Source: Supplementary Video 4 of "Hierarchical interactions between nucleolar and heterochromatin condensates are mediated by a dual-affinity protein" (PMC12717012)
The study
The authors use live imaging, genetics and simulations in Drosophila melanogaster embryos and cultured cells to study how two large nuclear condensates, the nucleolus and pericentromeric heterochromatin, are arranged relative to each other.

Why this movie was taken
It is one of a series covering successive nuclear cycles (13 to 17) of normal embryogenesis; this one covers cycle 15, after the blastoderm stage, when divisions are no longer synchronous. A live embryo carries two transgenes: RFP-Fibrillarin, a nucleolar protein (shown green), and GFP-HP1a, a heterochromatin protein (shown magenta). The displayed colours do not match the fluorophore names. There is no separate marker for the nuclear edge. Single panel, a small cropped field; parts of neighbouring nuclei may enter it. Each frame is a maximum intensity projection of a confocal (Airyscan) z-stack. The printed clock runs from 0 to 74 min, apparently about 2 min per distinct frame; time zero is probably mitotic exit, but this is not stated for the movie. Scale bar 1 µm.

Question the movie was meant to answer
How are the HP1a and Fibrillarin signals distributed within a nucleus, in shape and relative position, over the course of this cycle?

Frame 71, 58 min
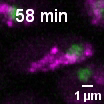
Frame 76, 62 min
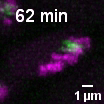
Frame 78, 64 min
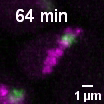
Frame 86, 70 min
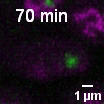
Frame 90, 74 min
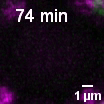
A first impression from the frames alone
The nucleolus outlasts concentrated HP1a and loses visible contact with it just before both disappear. Frames: the HP1a band becomes a dim arch at 66 min, loose patches at 68 min and a weak haze with one faint patch at 70 min, while Fibrillarin stays a compact body about 1.2 µm across, with no clear HP1a contact at 70 min. Notes record the residual bodies about 4.5 µm apart at 72 min, and both gone at 74 min. Known: H3 phosphorylation beside the methyl mark can release HP1a at mitotic entry, and processing factors leave the nucleolus early in mitosis. Inference: HP1a may leave first, so HP1a-rich contact may not be needed to hold the nucleolus together for a few minutes. The weakness is that the nucleoplasmic HP1a haze does not visibly brighten, and both signals drop at 66 min, so depth change contributes.

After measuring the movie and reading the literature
Heterochromatin protein disperses before the nucleolus at mitotic entry
As a fly embryo cell enters division, most of the heterochromatin protein HP1a spreads out one imaging step or so before the nucleolar protein Fibrillarin does; this was seen in 6 of 6 nuclei followed in cycles 15-17 but less uniformly in cycle 13, and the paper's own Figure 1b already shows it.

Limits first. These are display-scaled maximum projections without envelope, chromatin or H3S10ph markers, so cause and total protein cannot be tested.

The nucleus is entering mitosis. From 64 min its HP1a band fades, the nucleus rounds up by 72 min, and the outline is lost by 74 min. The file repeats frames, so the event spans five real time points.

The first reader's order is right for the bulk signal. Between 66 and 70 min the HP1a peak falls from 111 to 58 units while integrated Fibrillarin stays at 11.2k. HP1a around the nucleolus reaches about the nuclear median: 27 against 24 at 70 min, 19 against 23 at 72 min. But both proteins leave faint residues, 4.3 µm apart, at 72 min, so the nucleolus does not outlast every trace of HP1a.

Depth contributes, since both signals drop from 64 to 66 min, but it does not explain the later divergence. Nucleoplasmic HP1a does not rise in this nucleus; its median falls from 30 to 23, so local release is not proved here.

The order repeats. In 6 of 6 nuclei followed in cycles 15-17 (this one, a neighbour, three in cycle 16, one in cycle 17) a Fibrillarin body sits in diffuse or nearly diffuse HP1a. In one of these the movie ends before Fibrillarin is lost. Cycle 13 is less uniform: Fibrillarin keeps the larger fraction at 12 min in 8 of 10 nuclei after baseline correction, 6 of 10 without. There HP1a spreads in place: median 57.8 then 55.7 as foci flatten. Against a strict order, weak HP1a patches remain after Fibrillarin has gone in one cycle 16 nucleus and in cycle 13. The cycle 14 movie cannot test it.

The best explanation is ordered dispersal at mitotic entry, bulk HP1a first by roughly one time point. The mechanism is inference. Nucleolar cohesion without HP1a contact is not tested, since the nucleolus is itself dissolving; the paper's -rDNA embryos, with Fibrillarin spheres apart from HP1a, are better evidence that Fibrillarin bodies can stand alone.

The source paper already prints this. Fig. 1b, under 'HP1a and Fib foci disappear', shows Fibrillarin in diffuse HP1a in cycles 13-16, including stills matching this nucleus. The text passages found say only that both dissolve in mitosis. In chicken cells processing factors leave chromatin early and HP1α later. Two cited fly papers could not be read. What is left as new is a stated, counted order.

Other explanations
1. Nucleus or HP1a domain leaves the projected depth. About 8% as the main cause. For: HP1a peak -40% and Fibrillarin -32% from 64 to 66 min; nuclear HP1a median also falls. Against: Fibrillarin is flat from 66 to 70 min while HP1a halves; outline still visible at 70-72 min; cycle 13 median HP1a nearly unchanged as foci flatten.

2. Detection threshold or near-simultaneous dispersal: a brighter, more compact Fibrillarin body stays visible longer. About 10%. For: cycle 13 is only 6 of 10 on raw fractions, Fibrillarin also declines, and faint HP1a residues remain. Against: at 62 min HP1a was brighter than Fibrillarin (213 against 182), yet at 70 min 27% of the HP1a peak and 56% of the Fibrillarin integral remained.

3. Bleaching or display scaling. Under 2%: neighbours in the same frames keep bright HP1a.

4. Heterochromatin moves off with HP1a still bound. Unlikely for the main band, where the signal is lost, but possible for the rim patch at 72 min; not excluded without a DNA probe.

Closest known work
PMC12717012 (opened, source): nearest. Same strain and nucleus, order visible in Fig. 1b. Left as new: only the explicit statement and counts of the order, with the exceptions. It also shows Fib bodies without HP1a association (cycle 13 foci; -rDNA spheres), and that Pit knockdown halves the nucleolar edge occupied by H3K9me2.

PMC8823707 (opened by keyword): chicken DT40 prophase proteomics. Same question, opposite order: rRNA processing factors leave chromatin early, HP1α after envelope breakdown. Differs in species, paralogue and readout (chromatin association, not visible bodies).

PMC11217351, PMC8116211, PMC5852645 and PMC5963817: search hits only, not opened; openings shown do not report this order.

The papers the source cites for dissolution in mitosis (refs 22, 40) could not be read: one id I tried was not in the open collection and searches did not find the nucleolar work. Prior reporting there is not excluded.

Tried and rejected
Depth loss alone. Bleaching. Cycle 14 movie as a repeat: nuclei drift out of view, both signals intact when last seen. Rise in HP1a haze as proof of release in the main nucleus: not found. A uniform cycle 13 order: not found, 6 of 10 on raw fractions. A top-left nucleus in the main movie at 64 min looks like another case, but its measurement fell on the printed clock, so it is not counted. Automatic HP1a peak positions near adjoining nuclei are not used; local ring and body values are. The neighbour's 56 min point is cut by the field edge and not used. My first report called SV6 untestable; a check found one nucleus there.

